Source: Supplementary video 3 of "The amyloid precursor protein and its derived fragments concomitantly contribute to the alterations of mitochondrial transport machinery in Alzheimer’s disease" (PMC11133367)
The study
The authors ask whether the amyloid precursor protein (APP) and the fragments cut from it affect the proteins that move or anchor mitochondria along microtubules, using cell lines, neurons, mice and human brain samples.

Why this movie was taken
Mitochondrial movement was filmed in mouse embryonic fibroblasts (MEFs), whose mitochondrial network is flat enough for time-lapse imaging. The legends describe two comparisons: normal MEFs versus MEFs lacking APP, and normal MEFs (PSWT) versus MEFs lacking presenilins 1 and 2 (PSDKO), parts of the γ-secretase enzyme that cuts APP. There are four movie files for two legends, and no genotype is printed; by file order this is probably the PSWT control, but that is unsure. Single panel; the red signal is taken to be mitochondria, with the probe not named in the available text. 18 frames; frame interval not given. Scale bar 5 µm.

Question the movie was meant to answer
How much, and in what way, do the mitochondria of this cell move over time?

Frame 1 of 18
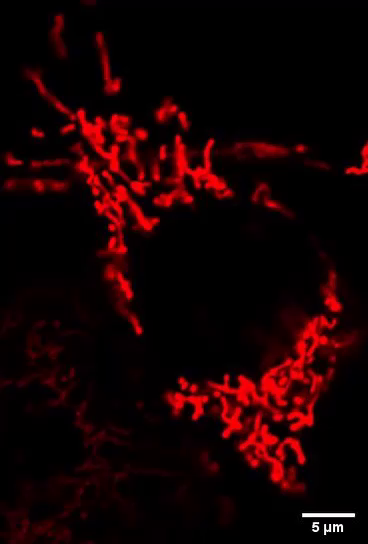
This fibroblast spreads its mitochondria around the nucleus, the unlabelled oval roughly 17 µm across, and sends some out into its thin margins. In mammalian cells generally, Miro and TRAK adaptors on the outer membrane couple mitochondria to kinesin-1, which mostly carries them outward along microtubules, and to dynein, which carries them back. Anchoring proteins such as syntaphilin, best known from axons, hold others still, while fission and fusion keep changing their lengths. The experiment asks whether APP, or its cutting by presenilin-containing γ-secretase, alters this balance of transport and anchoring; this cell is probably the PSWT control, though that is not certain.

At the start, the mitochondria form two dense groups on opposite sides of the nucleus, with few along its flanks. Most are short rods, curved tubules and small branched pieces, so the network is partly fragmented but not reduced to uniform dots. Beyond the upper group, single straight mitochondria lie along lines radiating toward the periphery, probably following microtubule tracks; these isolated ones are where travel will be easiest to recognise, since crowding hides it near the nucleus. A much dimmer network beside the cell probably belongs to a neighbour. One frame cannot tell moving mitochondria from anchored ones.

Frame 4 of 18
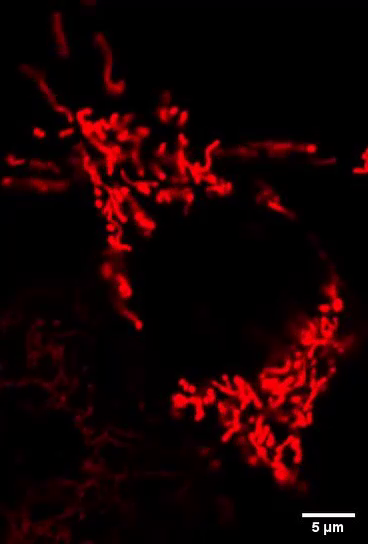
The fibroblast's mitochondria mostly jostle and bend in place rather than travel, as expected when many are tethered or entangled and motors pull only briefly. Both perinuclear groups keep their outlines, while tubules inside the lower group shift by up to roughly a micrometre and change neighbours from frame to frame. At its outer tip, an arched tubule closes step by step into a ring-like outline against the adjacent cluster; this could be fusion, but two mitochondria overlapping would look the same.

The clearest directed movement is in the strand running outward from the upper group: its leading tip advances about 1 µm away from the nucleus, in keeping with kinesin-driven transport, though stretching or a focus change could contribute. That tip begins as a bead set apart from the strand by a nearly dark gap and is later joined to it by a faint link, so it may be a separate mitochondrion. Nearby, one radial mitochondrion bends into an S while its hooked end stays almost fixed, suggesting local pulling or pushing against an attachment. Two short rods at the opposite margin barely move, so not everything is drifting together. With no frame interval, speeds cannot be given.

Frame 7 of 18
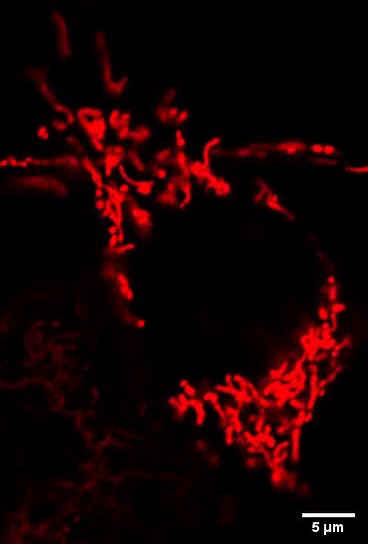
The fibroblast's mitochondria keep changing shape and alignment more than position. The apparent ring at the tip of the lower group opens: its outer limb swings away and straightens into a rod about 3.5–4 µm long, in line with a long straight tubule along that margin. This makes overlap or brief contact likelier than the fusion suggested earlier, and motors pulling on one part of a mitochondrion along a microtubule would probably straighten it this way.

The strand leaving the upper group again sends its tip outward, by about 1.7 µm. The tip resolves into two beads that stay linked to each other, while the dim gap behind the pair reopens to roughly 0.8 µm; the pair is therefore either a separate mitochondrion travelling ahead or an end held by a link too faint or out of focus to see. Mitochondria nearer the group on the same line have not yet moved clearly outward. On the opposite margin, separate pieces come to form a nearly continuous beaded thread, through alignment, fusion or a shift into focus. The S-shaped mitochondrion straightens while its hook stays put, strengthening the case for a local attachment. Both perinuclear groups remain in place, so long-range transport is still rare.

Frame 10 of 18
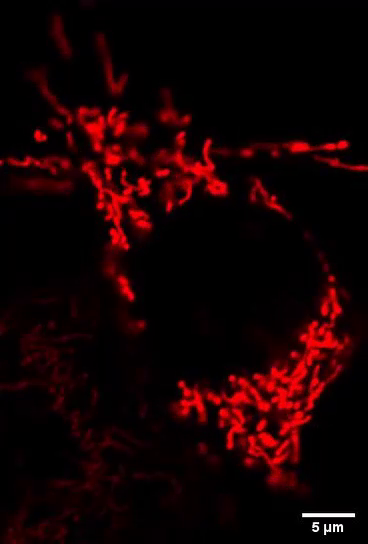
The fibroblast keeps sending mitochondria outward along one line while the rest of its network mainly rearranges locally. The strand leaving the upper group advances its tip another 1.4 µm or so, but the rear of the two-bead end piece follows by only about 0.8 µm, so the piece lengthens. The dim gap behind it is now spanned by a thin bridge, which could be a real tether being drawn out, a new contact, or a link coming into focus. The thicker mitochondrion behind also advances its front by about 1 µm, and a bead nearer the group starts outward by about 0.5 µm. Repeated advance in one direction fits kinesin-driven transport, with some stretching. On a neighbouring line, a faint piece and a peripheral mitochondrion become one continuous thread, by fusion, inward extension or a shift into focus.

In the lower group, the compact mass beside the nucleus loosens into separate short rods, and the long marginal tubule tilts to meet a thinner one in a V. Short motor pulls and cytoskeletal jostling probably untangle them, though a small focus change could sharpen the separation. The group's outline still holds, and the distant hooked mitochondrion remains in place, so directed travel stays the exception.

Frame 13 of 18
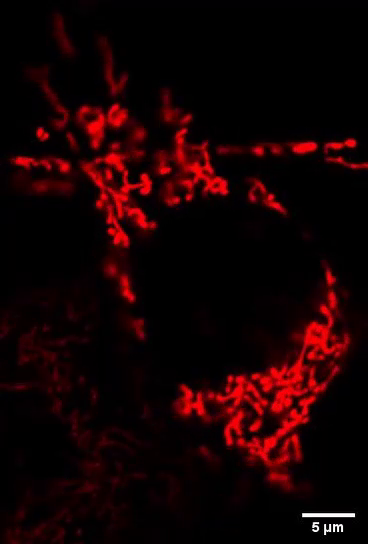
Transport and remodelling now meet along the outward-moving strand. The thin bridge behind the end piece disappears by frame 12, leaving a persistent gap of about 0.7 µm. Fission of a drawn-out tubule could do this, but so could the release of two mitochondria that were only in contact, since a dim gap was present here before. The tip advances only about 0.7 µm more, while a bead farther back on the same line moves outward by about 1 µm, so several mitochondria are now travelling along this track. The rear of the end piece, nearly 3 µm long, hooks toward the neighbouring thread and meets it, which could be contact, overlap or the start of fusion. That thread has meanwhile lost or withdrawn about 1 µm of its thin inner end. On the opposite margin, the thread's outermost bit parts from it and is lost from view, and the remaining end draws inward by only about 0.4 µm, too little to identify a motor.

In the lower group, a thin, straight tubule becomes distinct between the arm beside the nucleus and the main mass, suggesting tension between two held ends. Rods along the outer edge line up into a nearly continuous row, while tubules in the arm form a loop. Both groups stay in place, so local remodelling still outweighs travel.

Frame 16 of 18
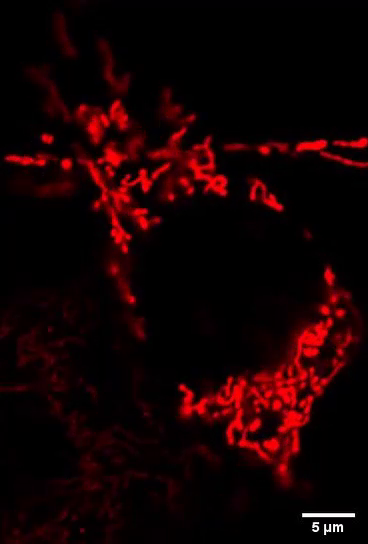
The fibroblast keeps moving mitochondria outward along one track while parts of its lower group look more broken up and rounded. The end piece advances its tip by at least another micrometre, reaching the edge of the view by frame 15, and its rear follows by about 0.8 µm, so the whole piece is travelling, in keeping with kinesin. The thicker mitochondrion behind advances its front by about 1 µm, keeping the gap at roughly half a micrometre, and a bead farther back moves about 0.6 µm; they follow as a loose convoy although the front pair is no longer visibly joined. The end piece's hooked rear straightens and leaves the neighbouring thread, making transient contact likelier than fusion. On the opposite margin, the thread shifts outward, its outer end by about 0.8 µm, and so leaves behind a round piece that hardly moves.

In the lower group, the outer row gives up a rounded body and then gathers into a compact clump, while the tubule at the end of the arm resolves into beads. Fission and recoil after loss of tension could do this, and imaging stress is possible. Focus also shifts, since a slanting radial mitochondrion beside the upper group fades, so some beads may be tubules crossing the focal plane. The thin connecting tubule persists, now bent, perhaps slackened.

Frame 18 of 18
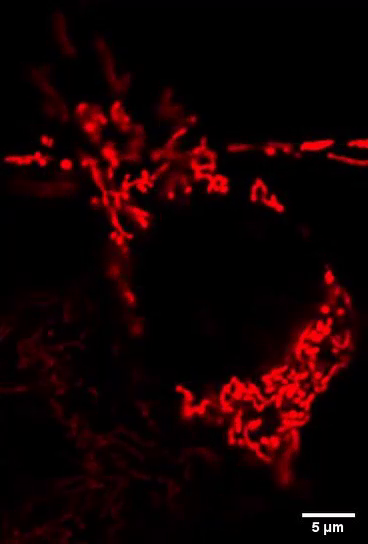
Outward transport continues to the end of the movie, and the strand's end piece now runs ahead of the mitochondria behind it. Its rear advances about 1.4 µm while the next piece and a bead behind it advance only about 0.5 µm each, so the gap widens to over a micrometre. The leading piece is therefore moving independently by now, in keeping with its own kinesin motors, although this does not show whether fission made it separate. The neighbouring thread's inner end also shifts outward by about 0.7 µm, yet the thread and round piece on the opposite margin hardly move, so whole-cell drift is unlikely.

In the lower group, beads resolve into a zigzag tubule and the outer clump loosens into parallel rods, while the connecting tubule is no longer distinct. The earlier suggestion of spreading fragmentation or imaging stress is therefore weaker: some beads were probably tubules crossing the focal plane, although fusion could contribute, and blurring at the group's outer tip supports a focus shift.

Overall, sustained travel is confined mainly to one radial track, where several mitochondria move outward in file, while both perinuclear groups remodel in place. This cell alone cannot show how APP or presenilin affects that balance.

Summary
This fibroblast keeps most of its mitochondria in two groups on opposite sides of the nucleus, with a few on lines radiating into thin margins. Generally, kinesin and dynein pull mitochondria along microtubules, anchors resist, and fission and fusion change their lengths; none of these proteins is labelled here. Times are frame numbers because the interval is unknown.

From frames 1 to 18 both groups stay in place while their tubules bend, straighten and regroup. Mitochondria on one radial track move outward in file: the leading tip advances about 4 µm by frame 10, and pieces behind it follow, mostly after frame 8. A gap opens behind the end piece at frame 12, by fission or by release of two touching mitochondria. The piece reaches the edge of the view by frame 15, and its rear advances about 1.4 µm from frame 16 to 18, in keeping with kinesin. On the opposite margin a thread assembles by frame 7, loses its outermost bit by frame 11, then shifts outward by under a micrometre and leaves a round piece behind. Apparent fragmentation of the lower group at frame 16 has reversed by frame 18, so focus shifts probably contributed.

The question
The movie answers partly. Most mitochondria move little over net distance: they wriggle, bend and change neighbours within stable groups (compare frames 1, 10 and 18), with local shifts averaging about 0.2 µm between successive frames. Sustained directed travel is clear mainly on one radial track, where the leading tip moves outward by roughly 6 µm before leaving view (frames 1 to 15) and a bead behind it by about 2.5 µm (frames 8 to 18). No inward transport is clearly shown. Without a frame interval there is no speed, and crowding and focus changes hide individual paths near the nucleus. In the companion movie, Supplementary video 4, mitochondria are separate short ovals that shift nearly twice as far per frame, but its genotype is not printed either, its interval may differ, and short pieces may simply move more freely. One cell of uncertain genotype cannot show an effect of APP or presenilin.

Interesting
1. Mitochondria on the radial track move as a loose convoy: the front advances from the start, beads behind follow mostly after frame 8, and the end piece then visibly parts from its follower (frames 12–18). The followers could be pulled through links too thin to see, recruited separately by motors, or carried as the margin extends. The file of movement is well supported; fission is not, because a dim gap lay behind the end piece in frames 1 and 7. Imaging a matrix marker, Drp1, microtubules and the cell edge together, with photoactivation to test continuity, would separate these.

2. One distant radial mitochondrion bends and straightens while its hooked end stays nearly fixed (frames 1–10), suggesting a local attachment. Confidence is moderate, because it dims steadily as focus shifts. Labelling ER, actin and vimentin, then disrupting each, could identify the anchor.

3. Loops near the nucleus come and go rather than accumulate: a ring at the lower group's tip closes by frame 4 and opens by frame 6, while a new loop forms at the upper group's inner edge by frames 16–18. Contact and overlap, brief fusion, or tubules crossing the focal plane could each produce this; confidence is low. Z-stacks, photoactivated matrix GFP and lower light doses would separate these.

